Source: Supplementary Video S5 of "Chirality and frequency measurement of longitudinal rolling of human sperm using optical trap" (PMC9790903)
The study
The authors hold single live human sperm, from semen of patients seeking IVF treatment, in an optical trap (1064 nm fibre laser, about 400 mW, 60x water immersion objective) in fertilization medium at about 25 °C. They film how each cell rotates and judge which way it points along the optical axis from the intensity pattern of its off-focus parts.

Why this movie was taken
It accompanies the discussion of what rotational motions a trapped sperm can display. Unstained bright-field view, seen from below, with no fluorescent marker; grey levels reflect focus and diffraction. The sperm head is held near the focal plane and the tail may lie out of focus. Single panel, cropped to 90 x 90 pixels. The camera ran at 90 or 200 frames per second depending on the patient; which applies here is not stated, and many frames in the file appear duplicated. No clock or scale bar is visible in the frames supplied.

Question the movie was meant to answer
What kinds of rotational motion does a trapped human sperm show, and in which direction is each?

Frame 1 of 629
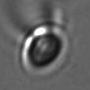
A single human sperm is held at its head by the laser trap, leaving its flagellum to work against an almost fixed point. The cell has a flattened head packed with condensed DNA and capped by the acrosome, a midpiece wrapped in mitochondria, and a long tail. In the tail, dynein motors use ATP to slide axonemal microtubules and produce bending waves. In free-swimming human sperm, the three-dimensional component of that beat rolls the cell about its long axis. Trapping removes most forward progress, so the rotation can be watched in place. The experiment asks which rotations remain and in which sense they run, which also requires knowing whether the head points toward or away from the viewer.

At present the head shows an oval, dark outline with faint internal texture, so a fairly broad aspect of it probably faces us, perhaps tilted. The intense patches along one side of its rim may come from the neck or midpiece bending away from the focal plane, although refraction at the head's edge could contribute. Blurred bands beyond that side are probably the defocused tail. One frame cannot show whether the flagellum is beating, or the direction of any rotation.

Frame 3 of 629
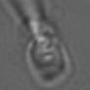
The trapped sperm has turned its head sharply within two file frames. These probably hold only one new exposure, so the turn took about 5-11 ms at the stated camera rates. The compact, dark oval has given way to a longer, paler head that tapers to a neck, with the proximal tail leading away as defocused bands. The head's long axis now probably lies closer to the image plane, with more of its flat face toward us, so the earlier view was likely more foreshortened than I suggested. A focus shift could account for some of the lost contrast, but not easily for the new outline and the exposed neck.

With its head held but free to pivot, the cell probably converts flagellar bending into head tilt and roll, although torque from the trap on the flattened head may contribute. The tail lies on the side inferred earlier. Two orientations cannot separate roll from tilt, or give a rotation sense.

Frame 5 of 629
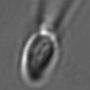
The trapped sperm has swung its tail base across to the other side, and its head has turned the opposite way about the held region: the neck went one way while the head tip went the other. The head also looks narrower and darker, with a crisp rim, though its long axis still lies largely in the image plane. This suggests it has rolled from its broad face toward a thinner profile, where light crosses more condensed chromatin, although a focus change could add contrast. The dark outline in the first frame may therefore have reflected roll as well as the foreshortening I proposed.

Flagellar bending probably drives both motions. A side-to-side beat would rock the head, whereas a bent neck carried around by rolling would also switch sides, so the two remain unresolved. The cell changed in a single step and then held still, probably because of a duplicated frame, so the speed and rolling sense remain uncertain.

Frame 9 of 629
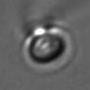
The trapped sperm has tipped its long axis toward the viewing axis, so its head is now foreshortened to a compact oval with intense patches at the neck and a fainter, more defocused tail. It then pivoted while staying tipped. The tail base first swung clockwise in this view, then about 80° back counterclockwise by the shortest route. The oval's longer dimension stayed roughly crosswise to the neck, so head and neck probably turned as a unit, a wobble about the trap rather than mainly a roll about the long axis.

The return of this shape favours foreshortening for the opening view, so roll need not explain it, as I suggested last time. Flagellar bending probably levers the head against the trap, while optical forces may pull the elongated head upright. The reversal suggests rocking, although steady rotation sampled too sparsely could look the same. The last two frames match, probably duplicates, and which end faces us remains unclear.

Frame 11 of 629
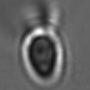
The trapped sperm has levered its head back toward the image plane and probably rolled partway about its long axis at the same time. The head now extends farther from the neck and is narrower crosswise, while its neck end has hardly shifted. Tilt alone could lengthen the outline along the neck axis, but should not narrow it crosswise. Its taper away from the neck also fits a more edge-on view, since human sperm heads thin toward the acrosomal tip. The darker interior agrees with a longer light path through condensed chromatin, although defocus could contribute to both darkness and apparent width.

The proximal tail now leaves the neck as a more distinct straight band, so it too probably lies nearer focus. Flagellar torque is the likely driver, with the trap providing the pivot. Roll therefore probably accompanies the wobble I emphasised last time, but its sense remains unresolved because either face could have turned toward us.

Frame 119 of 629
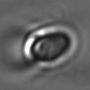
The trapped sperm has changed from rocking to circling. Until about frame 70, its tail base stayed almost entirely on the upper side of the head in this view. It swept from upper left to right and jumped back, with no net turn, so the early reversals were genuine rocking. After that it reached the lower side too, and by now it travels right round the held head. Over about ten frames it moves from beyond the neck at the top, past one side and the bottom, to where it now points left. From about frame 71 the net course is nearly four clockwise turns in this view, though large steps leave some room for undersampling.

The two modes may be one motion. A tail base carried clockwise in a cone would seem to rock while the cone leaned to one side, and would circle once it stood upright enough to enclose the line of sight. The circling is still uneven in that way: the tail base lingers near the top, where the head turns pale and its neck stands out, then sweeps quickly through the opposite side. A three-dimensional flagellar beat would drive this with the trap as pivot, and optical torque may be slowly bringing the cell upright. The familiar head profiles recur, so the cell has not visibly tired. The sense of rolling about the long axis still depends on which end faces us.

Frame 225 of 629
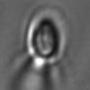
The trapped sperm keeps the same mixed motion after many more cycles. Its neck and tail base again circle the held head clockwise in this view, which strengthens the case for net circling. The tail base backs up briefly from one side toward the bottom of the view, then passes over the top, down the opposite side and back to the bottom. Such backsteps now look like a recurring feature, although sparse sampling could still exaggerate them.

The head alternates between a long, narrow profile with an exposed neck and a shorter, broader one more than once per circuit. Individual flagellar bends therefore probably tip the head, while the three-dimensional part of the beat carries the neck around more slowly. Because a flattened head also changes width as it turns edge-on, roll probably contributes. The sustained motion implies that dynein still has ATP and that the trap laser has not visibly impaired the cell. The sense of roll remains unresolved.

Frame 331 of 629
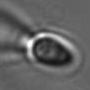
The trapped sperm keeps circling its held head clockwise in this view, making about ten turns since the last note with no visible loss of vigour, so dynein is evidently still powering the flagellum under continued laser exposure. The circling has become more even: the tail base now visits all bearings about equally and backsteps are rare, whereas it earlier lingered at the top. The cell's mean axis has therefore probably come more upright in the trap. In the latest circuit the tail base travels from the top, down the far side, through the bottom and round to the left, apart from a short backstep near the lower right.

Two head profiles within this circuit lie along a similar line with their intense edge on opposite sides, but their necks are at opposite ends. Half a turn of circling would carry the same flank across, so this pair does not show roll. A better hint is that the head's outline, since about frame 100, has turned by about a quarter turn per new exposure while the tail base moves about a fifth. The head thus seems to roll relative to the circling, although a rhythmic tilt could mimic it.

The tail looks most distinct at several bearings, including top, left and bottom. This weakens my earlier suggestion that optical torque favours certain orientations. The sense of roll remains unresolved without knowing which end faces us.

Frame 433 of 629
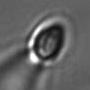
The trapped sperm still circles its held head with no sign of tiring. Its tail base passes clockwise in this view from the left, over the top and down the right side to the lower left, most of a circuit in about ten frames. That resembles the earlier pace, so dynein is probably still well supplied with ATP. No backstep is evident here, so backsteps may not occur in every circuit, although the large jumps could hide one.

The head shifts from a tapered profile with one intense flank, to a nearly symmetric one, to a shorter, broader oval, then back to a tapered form. Tilt with some roll would explain this. The tapered views at the left and lower left both carry the intense flank on the side leading the circling, so head attitude may be partly coupled to circling, though this is only one circuit. An intense patch inside the tipped head is probably light refracted through the head or defocused neck, though a nuclear vacuole could contribute. The sense of roll remains unresolved.

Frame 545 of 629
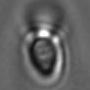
The trapped sperm is still turning vigorously around its held head, so its dynein-driven beat shows no visible decline since the last note. The tail base moves clockwise in this view from top to right to bottom. The head then tips toward the viewing axis and hides the neck, and the neck next appears at the top. It may have circled past the left or swung through near-upright, so the sense of that last step is not directly seen.

The tipped head and the tapered, neck-up profile that follows both recur after about eight frames. Head tilt therefore probably follows the circling rhythm, as I suggested last time. The intense flank does not: it trails with the neck at the right but leads at the bottom and top, weakening my proposed leading-side link. Partial roll could explain the switch, as could a changing neck bend. Probable duplicate frames leave few distinct views per turn, and the sense of roll remains unresolved.

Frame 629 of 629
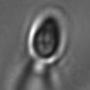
The trapped sperm ends the movie still powered by dynein, with no visible loss of vigour. Its tail base makes most of a clockwise circuit in this view, from the lower left past the left and over the top, then down the right side to the bottom. It takes about nine frames with no visible backstep, close to the earlier pace.

The head rocks about twice per circuit. Narrow, tapered profiles with an exposed neck recur at the lower left, upper right and bottom, separated by shorter, broader ones. The tapered views all carry the intense flank on the leading side, while the broader view at the right carries it on the trailing side, as before. My leading-side link therefore probably holds for the tapered phase only, suggesting that tilt, and perhaps roll, is partly locked to circling. Changing neck bend could mimic this.

Clockwise net circling with rhythmic tilt is well supported. Roll is probable, but its sense remains unresolved because which end faces us is still unknown.

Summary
A living human sperm uses dynein to slide axonemal microtubules and bend its flagellum, while the laser trap holds its head and prevents it from swimming away. The flagellar torque therefore turns and tilts the cell in place. Until about frame 70 the tail base swung back and forth on the upper side of the head, with no net turn. It then began to pass right round the head, and from about frame 211 it visited all bearings nearly evenly. From frame 71 to 629 it made about 44 net clockwise turns in this view, each taking about ten file frames, with backsteps that became rarer. The head tilted during each circuit and probably also rolled. The circling rate did not fall, and rose slightly from about 0.185 to 0.20 turns per distinct exposure, so dynein evidently still had ATP. About half the file frames appear to be copies. If the 315 alternate frames are consecutive exposures, the record lasts about 3.5 s at 90 frames per second or 1.6 s at 200, and the circling runs at about 17-18 or 37-40 turns per second. The lower value is near the 20 Hz beat of tethered human sperm (PMC5680276), but the camera rate is unstated.

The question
The movie answers the question partly. It shows the tail base first rocking (frames 1 to about 70), then circling the held head clockwise as seen from below. Steps of about 70° per exposure mean that faster turning the other way cannot be wholly excluded. It also shows repeated head tilt, which alternates rather than having one sense. Roll about the long axis is probable: the head outline turns by about a quarter turn per exposure, at a different rate from the tail base. That step is too close to 90° for a two-fold outline to give the sense, and a rhythmic tilt could mimic it. Free-swimming human sperm heads rotate counterclockwise viewed from head to tail (PMC10729817), but these frames do not establish which end faces us, so that rule cannot be tested here.

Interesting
First, rocking gave way to circling. A clockwise conical motion that first leaned to one side and later stood upright in the trap would explain both, since a clockwise component is already present during the rocking. I am confident of the change and moderately sure of this reading. Tracking the cell in three dimensions while varying laser power would show whether the trap rights it.

Second, the head tilts about 2.2-2.3 times per circuit. Its rhythm, about 0.43-0.44 cycles per exposure, equals the sum of the clockwise circling (about 0.19-0.20) and a weaker counterclockwise component (about 0.24). That could be head roll opposing the circling, or an uneven flagellar beat of about 0.22 cycles per exposure with a slow roll. The rhythms are clear, but their cause is not, and aliasing is possible. Faster volumetric imaging of head and flagellum together would separate these.

Third, pale patches inside the head often lie toward the neck (frames 9, 119 and 433) but are weak at frame 629. They could be nuclear vacuoles, though refraction or defocused neck is at least as likely. Imaging the same cell through focus, then with a DNA stain, would distinguish them.

